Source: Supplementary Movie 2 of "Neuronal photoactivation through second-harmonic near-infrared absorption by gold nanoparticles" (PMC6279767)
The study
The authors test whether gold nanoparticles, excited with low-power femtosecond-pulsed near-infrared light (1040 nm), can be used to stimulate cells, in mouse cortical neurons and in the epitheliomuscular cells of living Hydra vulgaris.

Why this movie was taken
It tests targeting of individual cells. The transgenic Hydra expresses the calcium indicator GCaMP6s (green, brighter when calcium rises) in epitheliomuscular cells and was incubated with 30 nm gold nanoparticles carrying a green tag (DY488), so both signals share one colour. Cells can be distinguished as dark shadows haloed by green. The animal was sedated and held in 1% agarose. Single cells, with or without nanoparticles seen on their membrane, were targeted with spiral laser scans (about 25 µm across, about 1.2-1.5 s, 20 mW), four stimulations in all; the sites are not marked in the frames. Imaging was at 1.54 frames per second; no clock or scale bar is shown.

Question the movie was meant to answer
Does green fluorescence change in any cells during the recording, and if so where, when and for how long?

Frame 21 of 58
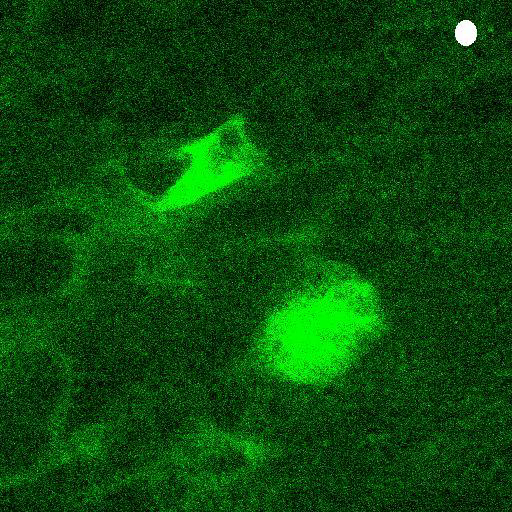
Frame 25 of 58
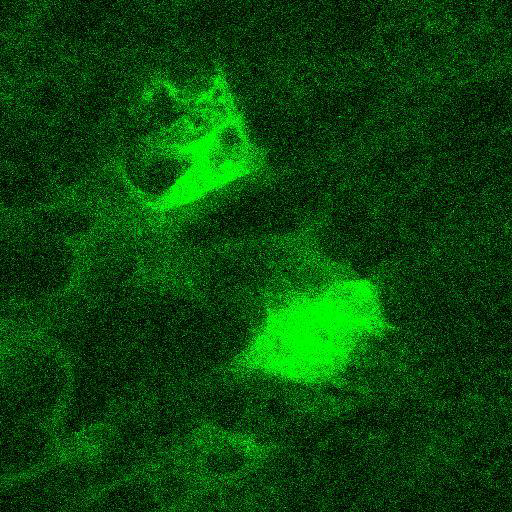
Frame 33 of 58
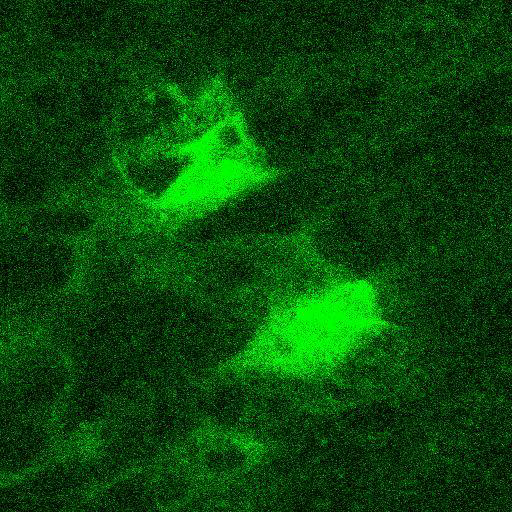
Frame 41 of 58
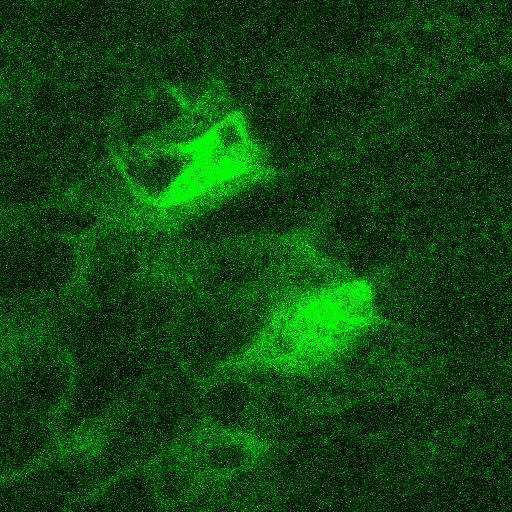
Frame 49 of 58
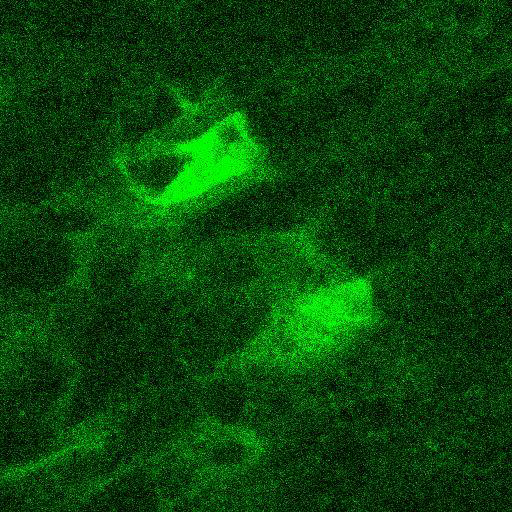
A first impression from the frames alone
Delayed, scan-free second ignition in a strip-like compartment beside the first cell. Seen: in frame 28 the first cell's base has a clean edge. By frame 30 a strip parallel to that edge has lit and by 31 it ends in a pointed tip. It fades while the cell core stays near saturation, leaving a dim band still separable late in the movie. No marker or stray-light band is present, and the first cell had been bright for roughly 9-10 s. Inference: this may be a separate compartment, such as a basal muscle process or a coupled neighbour, that crossed threshold late. A sudden all-along-the-strip onset fits regenerative entry or store release better than slow diffusion from the core. The strip also clears when the core does not, so it probably lacks the persistent leak proposed for the core. This would be delayed cell-to-cell or body-to-process transmission after optical stimulation.

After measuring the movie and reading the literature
Delayed calcium flash beside a laser-stimulated Hydra cell
In one recording of one Hydra, about ten seconds after a laser-stimulated muscle cell lit up and with no scan running, a strip along that cell's edge suddenly brightened, spread from its middle to both ends in about a second and faded over several seconds; what triggered it is untested.

What is seen, in one strip of one animal, is solid. A Hydra epitheliomuscular cell lit by the second laser scan has a clean lower edge. The tissue just beyond it stays flat through frame 28, then doubles in one frame (band 110 to 225 grey levels) and fades with a time constant of 5.4 s. It starts in the middle, reaches both ends a frame later and the right tip the frame after. The last stimulus dot was six frames earlier. Background is level and the adjoining cell does not shift at frame 29, so this is a calcium-indicator event, not a light or focus step.

What it is remains less certain. Silence for ten seconds against a saturated core, and no response to scan 2 although most of the strip lay inside its circle, suggest a compartment distinct from the core. Against that, no dividing border is resolved: the late border is softer than the earlier edge, and strip brightness grades outward. An adjoining cell (about 55%) is only modestly favoured over an obliquely cut process of the same cell.

What caused it is untested. Four new sites lit without a scan after frame 26, and only one, this strip, borders the first cell. The apparent simultaneous rise in the second cell's flank may be movement: its contour shifted by up to 10 px and its total signal did not rise. No event occurred in the four pre-stimulus windows available, too few to exclude spontaneous activity. Gap-junction block, store depletion, membrane or actin labels, unclipped data and unstimulated controls are missing. The reader's case for regenerative entry fails because its premise, simultaneous onset along the strip, is wrong; the contrast with a persistent core cannot be judged because the core is clipped.

The paper plots this event but, in the passages read, does not discuss it. The abrupt second step in the yellow trace of Fig 4g is reproduced at frames 29-31 from the digitised outline and disappears when the strip's pixels are removed. The text reports only rises on stimulating nanoparticle-bearing cells.

Delayed calcium waves in cells adjacent to nanoparticle-laser-treated cells are already known from culture, and Hydra epithelium is electrically excitable and probably gap-junction coupled. What remains is one new example in a living Hydra, and a caution that this published single-cell trace contains a late event outside the initially lit body.

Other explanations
1) Spontaneous or tissue-wide epithelial activity, ~35%. For: 3 of 4 scan-free late sites do not border the first cell; Hydra epithelium fires propagated action potentials. Against: rest of field flat at f30 (block mean +0.38, within control scatter); the second-cell coincidence may be movement. 2) Basal process or hidden lobe of the first cell, ~30% (a question of place, so it can combine with the others). For: lies along the base, pointed, graded border. Against: long silence; 5.6-6.3 um wide while ectodermal processes are described as discrete condensed fibres (no width given). 3) Late consequence of direct irradiation of that strip, ~15%. For: 84% inside spiral 2. Against: flat for 9 s afterwards. 4) Imaging laser acting on nanoparticles, ~10%: the authors raise this contribution themselves; not testable here. 5) Focus or drift, ~3%: out-of-plane motion of this one edge cannot be fully excluded, but nothing beside it moves at f29 and the dark shadow below gains only a few levels. 6) Diffusion or blooming from the core, ~2%: flat baseline for 15 frames.

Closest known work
Nearest, opened: PMC4409398, gold-nanoparticle laser manipulation of cultured cells, where 'an intercellular calcium wave in adjacent cells was observed after a delay', ascribed there to IP3 via gap junctions or ATP. Same: nanoparticles, laser, delayed calcium next to treated cells. Different: culture, Fluo-4, perforation, several cells. What is left as new: one example in living Hydra, in a strip itself mostly inside the scan, and the fact that it is the unexplained step in a published trace. PMC3629559 (opened): laser wound in fly epidermis, immediate calcium wave at 6.9 um/s through innexin junctions. PMC7452734 (opened): Hydra epithelial action potentials, likely propagating through gap junctions; this supports the spontaneous rival. PMC5576072 (opened): muscle-process anatomy. PMC2324012 (opened): femtosecond laser on one osteoblast, calcium rise and contraction straining neighbours. PMC2324058 (not opened, abstract): femtosecond-induced calcium waves. Ten searches found no report of this in Hydra.

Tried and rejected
Rejected: illumination step, repeated frames, field-wide brightening; gradual rise from frame 20; response at scan 2; simultaneous all-along onset; scan-line timing as sole cause of the apparent spread, since ends scanned before and after the middle both lag a frame (reasoning). Withdrawn after checking: the second-cell flank as a clear second calcium event, because its contour shifts and its total does not rise; the sharp dividing border, because the late border is 9 px against 5 px; the patch above the first cell as scan-free. Not testable: persistence of a core leak (clipped); spontaneous rate (4 pre-stimulus windows).

